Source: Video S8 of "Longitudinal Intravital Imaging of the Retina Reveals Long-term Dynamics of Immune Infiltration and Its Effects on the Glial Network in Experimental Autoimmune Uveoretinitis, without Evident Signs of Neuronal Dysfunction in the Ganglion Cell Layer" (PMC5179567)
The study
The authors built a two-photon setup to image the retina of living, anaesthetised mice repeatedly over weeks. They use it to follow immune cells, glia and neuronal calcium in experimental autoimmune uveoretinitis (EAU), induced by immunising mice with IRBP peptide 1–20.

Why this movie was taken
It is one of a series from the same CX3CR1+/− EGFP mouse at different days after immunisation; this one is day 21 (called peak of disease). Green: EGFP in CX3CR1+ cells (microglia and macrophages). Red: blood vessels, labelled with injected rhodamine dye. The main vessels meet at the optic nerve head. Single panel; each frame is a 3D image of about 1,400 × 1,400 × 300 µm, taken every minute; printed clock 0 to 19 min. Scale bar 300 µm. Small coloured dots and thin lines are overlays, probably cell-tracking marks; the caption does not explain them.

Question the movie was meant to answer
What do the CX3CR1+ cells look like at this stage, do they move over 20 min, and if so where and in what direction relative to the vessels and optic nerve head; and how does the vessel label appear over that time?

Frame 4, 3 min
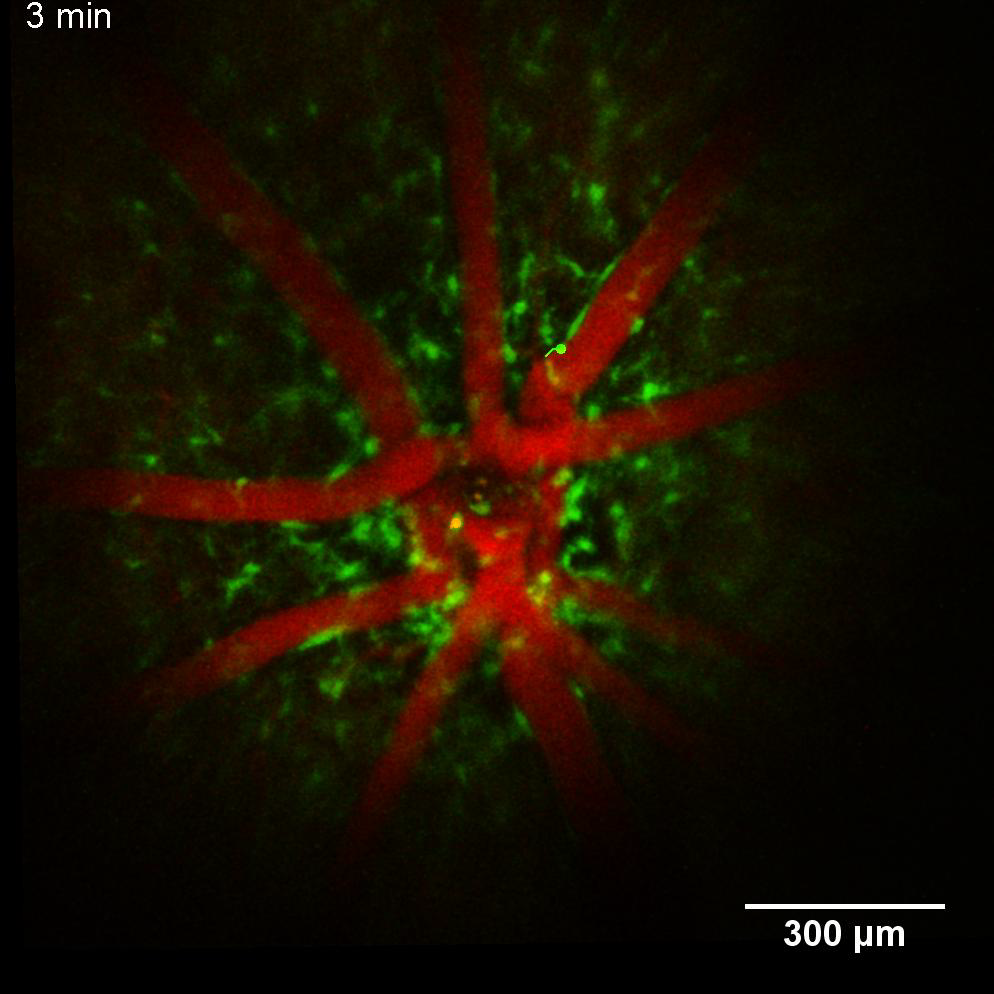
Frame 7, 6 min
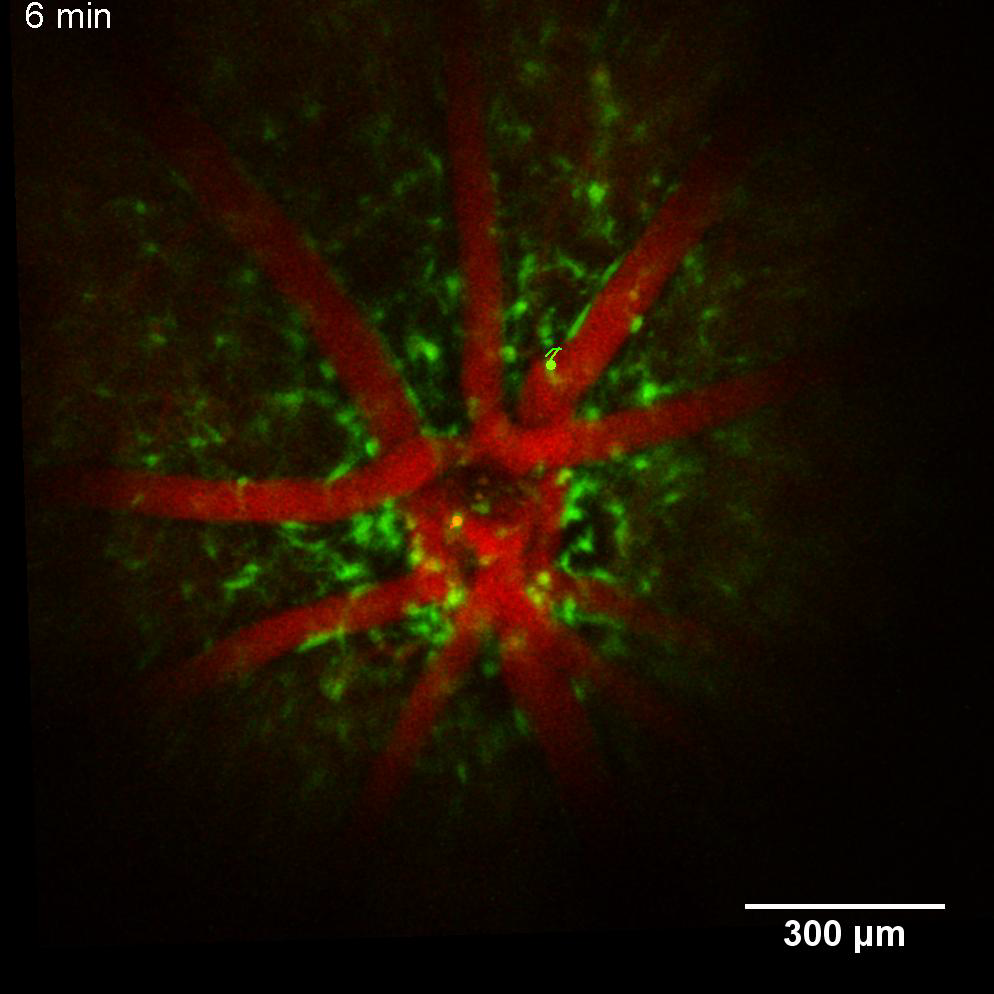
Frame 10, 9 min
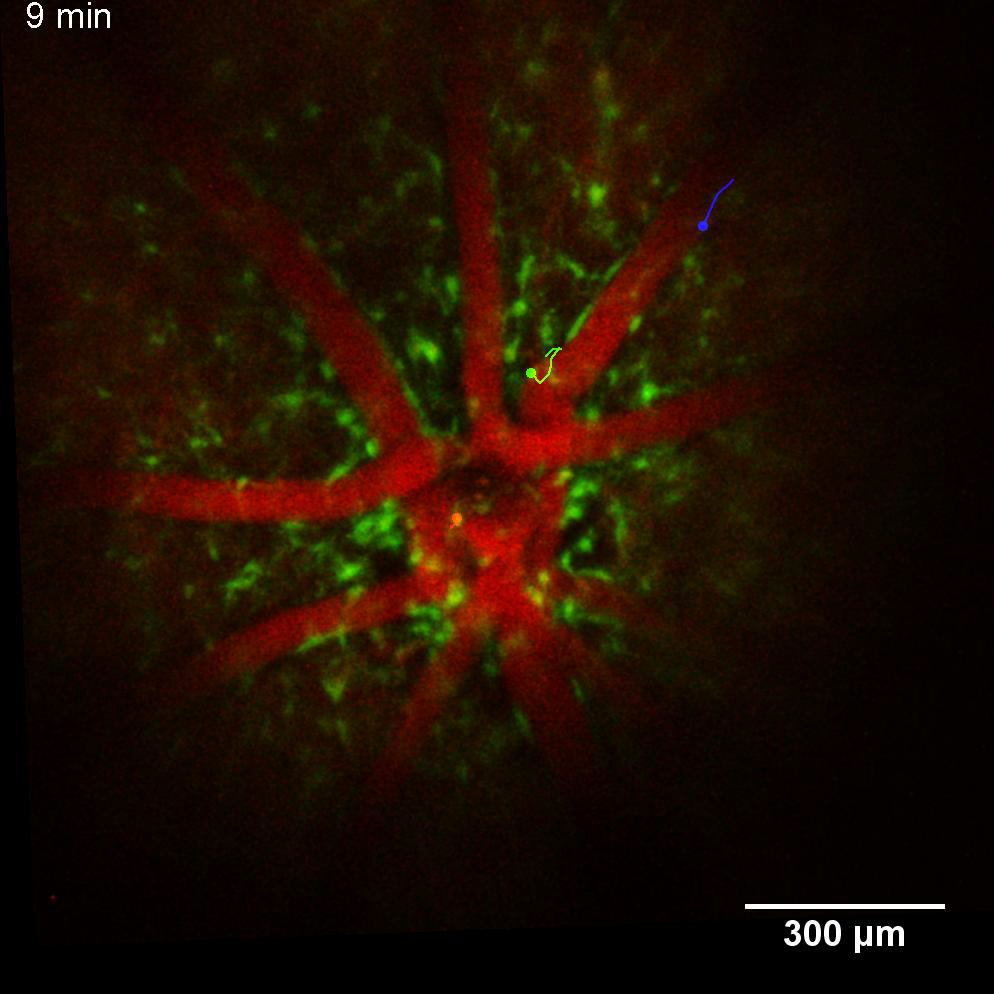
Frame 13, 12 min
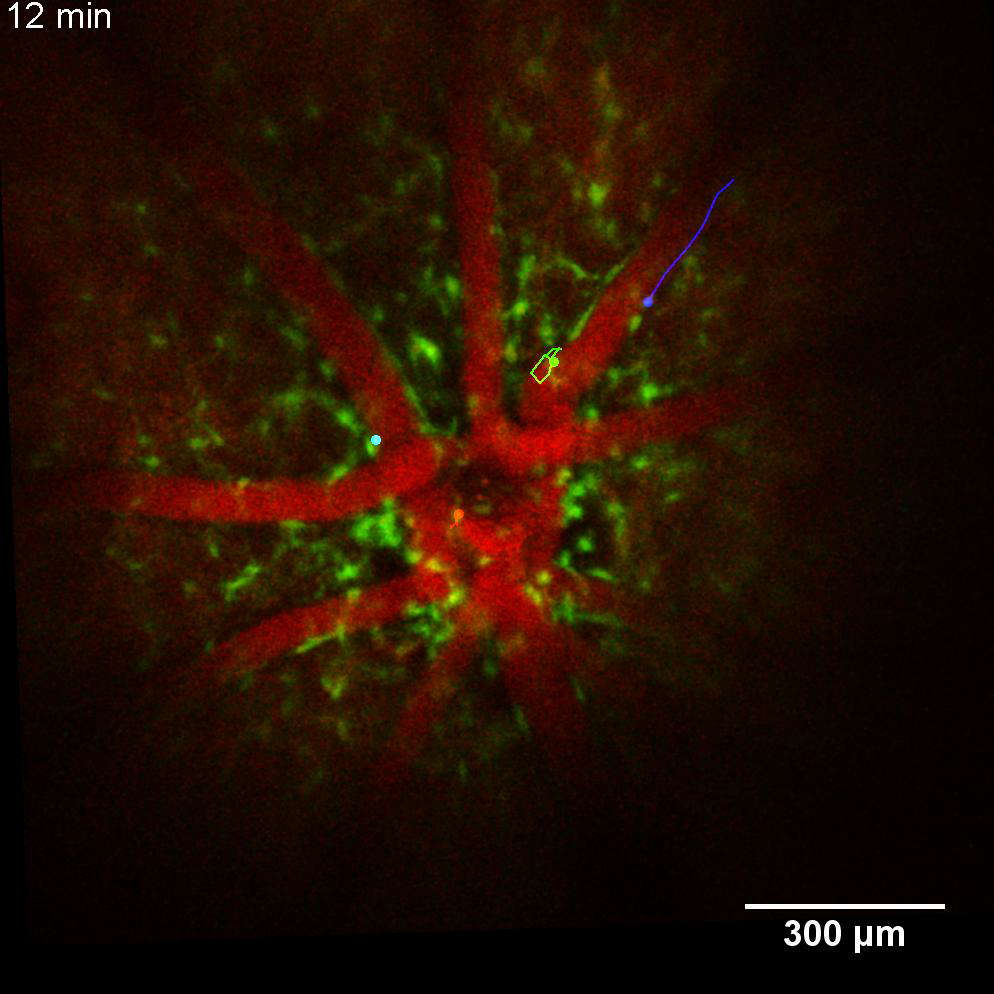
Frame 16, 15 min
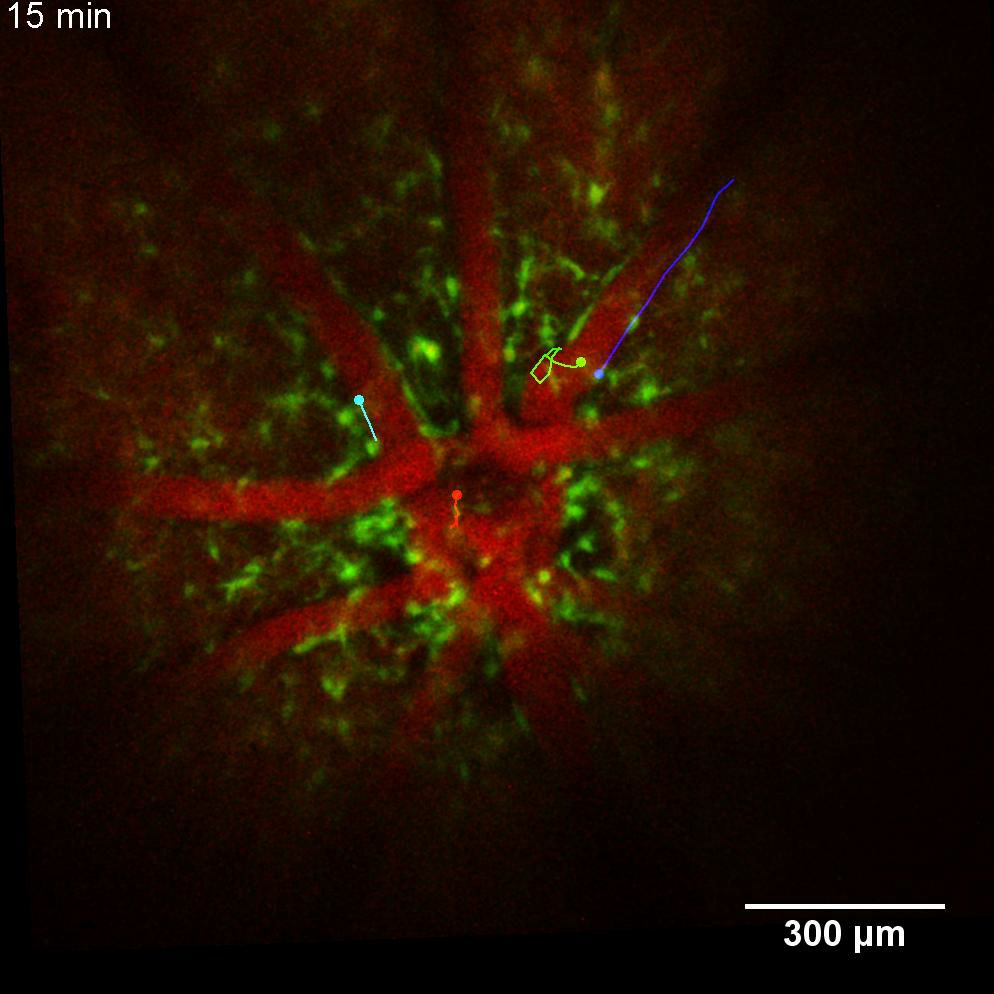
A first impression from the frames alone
Rhodamine haze builds diffusely in the tissue until distal vessels appear as dark shadows against it. Seen: tissue rhodamine rises from about a fifth of vessel brightness at 1 min to about two-thirds at 19 min (my earlier estimates), with no point source. By 15-19 min some distal vessels look darker than the tissue around them, while EGFP+ cells above the disc stay sharp. Inference: the added dye lies deeper than the large vessels, which absorb or scatter light and so shade it. Leakage through an inflamed blood-retina barrier is one source. Dye pooling in the choroid, whose capillaries are known to be permeable, is another and would need no retinal leak. The vessel signal becomes grainier from about 8 min, so falling plasma dye with a rescaled display could account for part of the rise.

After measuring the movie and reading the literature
Retinal dye haze is probably mostly display rescaling
The red haze that seems to flood this inflamed mouse retina over 20 minutes looks mostly like a fairly steady glow that gets brighter on screen as the dye in the blood fades, and the dark vessels are shadows already present at the start.

The deciding test, raw dye signal by depth in EAU and healthy eyes, cannot be run on these exported projections. What follows separates what is seen from what is inferred.

Seen: the haze looks as the reader said. Red rises more than 1.5x in 143 of 145 tissue blocks, and tissue/vessel ratio climbs from 0.12 to 0.51. All 8 distal vessels measured change from brighter to darker than their flanks.

Seen: the shadows are not new. In green, the same 8 of 8 vessels are dark in the first minutes, and late red takes on the pattern early green already had (correlation -0.43 early, +0.62 late). Dips are wider than the lumen in 4 of 4, so the glow probably lies below the vessels, as the reader inferred. Dye-free images from the same paper show the same shadows, in healthy mice too.

Inferred: most of the threefold rise is amplification. Vessels keep nearly the same displayed brightness (0.94x) but noise per unit signal rises 2.66x. After correction vessels are at 0.35x and tissue at 1.12x, with a block median of 1.01. Simulation shows this correction is if anything too small. A second ruler, red at EGFP+ cells, agrees in direction but not in size (2.6x or 5x depending on mask), and the two do not follow each other minute by minute. Cells taking up dye could explain that. So the exact correction is uncertain, and a small true rise remains possible: 14 of 145 blocks exceed 1.25x after noise correction.

In the other movies of this mouse, tissue/vessel ratio rises in 3 of 3, including day 7 before clinical signs. There and at day 14 displayed tissue barely rises; vessels dim. At day 28 the display rises but corrected tissue falls. A rising ratio therefore does not by itself show inflamed, leaking vessels.

The paper cites Videos S6-S9 for leak in EAU but not in healthy controls. I found no dye measurement and no healthy dye movie; its healthy series shows off-vessel red patches at 2 of 5 time points. The dye is sulforhodamine 101. Related i.v. work shows plasma clearance with tissue uptake in brain, and EAU eyes leak larger tracers at three weeks. Leakage is plausible; this movie does not show its progress. What the glow consists of is untested.

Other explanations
Shares below are for the main cause of the displayed rise in this movie.
1. Progressive leakage through inflamed retinal vessels: about 12%. For: authors' view; EAU leakage at 3 weeks elsewhere; 14 of 145 blocks rise after correction. Against: median block 1.01; ratio also rises at day 7, before clinical signs (0.138 to 0.301); no perivascular halo seen. Leakage completed before recording is not excluded.
2. Dye filling choroid or outer retina during the movie: about 8%. For: source lies below the vessels; choriocapillaris is leaky (abstract; established). Against: little net rise; no depth data.
3. Focus drift deeper: about 4%. For: green pattern correlation falls to 0.85. Against: green brightness and lateral position steady, green shadows present early.
4. Dye-free lumen in a dye-filled layer at the same depth (for the dark bands only): about 10%. Against: green bands from the start; dips wider than lumen.
Composition of the steady glow (separate question, overlapping): autofluorescence/EGFP bleed-through likely part (about 50%); choroidal or earlier-leaked dye likely part (about 50%). Falling corrected tissue at days 14 and 28 argues for some dye.

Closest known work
Nearest: PMC5179567 (source, opened) shows this footage and calls it leak. Left as new here: only the caution that fading lumen, apparent rescaling and pre-existing shadows can produce the look.
PMC3324425 (opened): i.v. sulforhodamines in rodent brain leave vessels over 1-2 h and stain astrocytes by about 40 min. Same: plasma signal falls relative to tissue. Differs: brain, slower, cellular.
PMC8979956 (opened): IRBP EAU with 4.4 kDa-2 MDa dextrans; leak hard to detect before 2 weeks, partial at 3 weeks, particularly optic nerve head. Same disease; larger tracers.
PMC12710776 (opened): fluorescein angiography; early signal mainly choroidal; treats clearance. Different dye and optics.
PMC3634003 (opening only): normalises leak to arterial kinetics.
PMC6443350 (opening only): high-permeability choriocapillaris.

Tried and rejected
Lateral drift: under 1 pixel. Laser or optical loss: green brightness and noise flat. First bootstrap script printed nothing; rerun. Upper-left profile missed the vessel; redrawn. My first statement that two gain rulers agree in size did not survive the stricter test and is withdrawn; so is calling the scaling frame-by-frame as shown. Noise against all-pixel brightness mixes tissue and vessel; fixed masks used instead. Searches found no direct precedent for retinal sulforhodamine leakage.

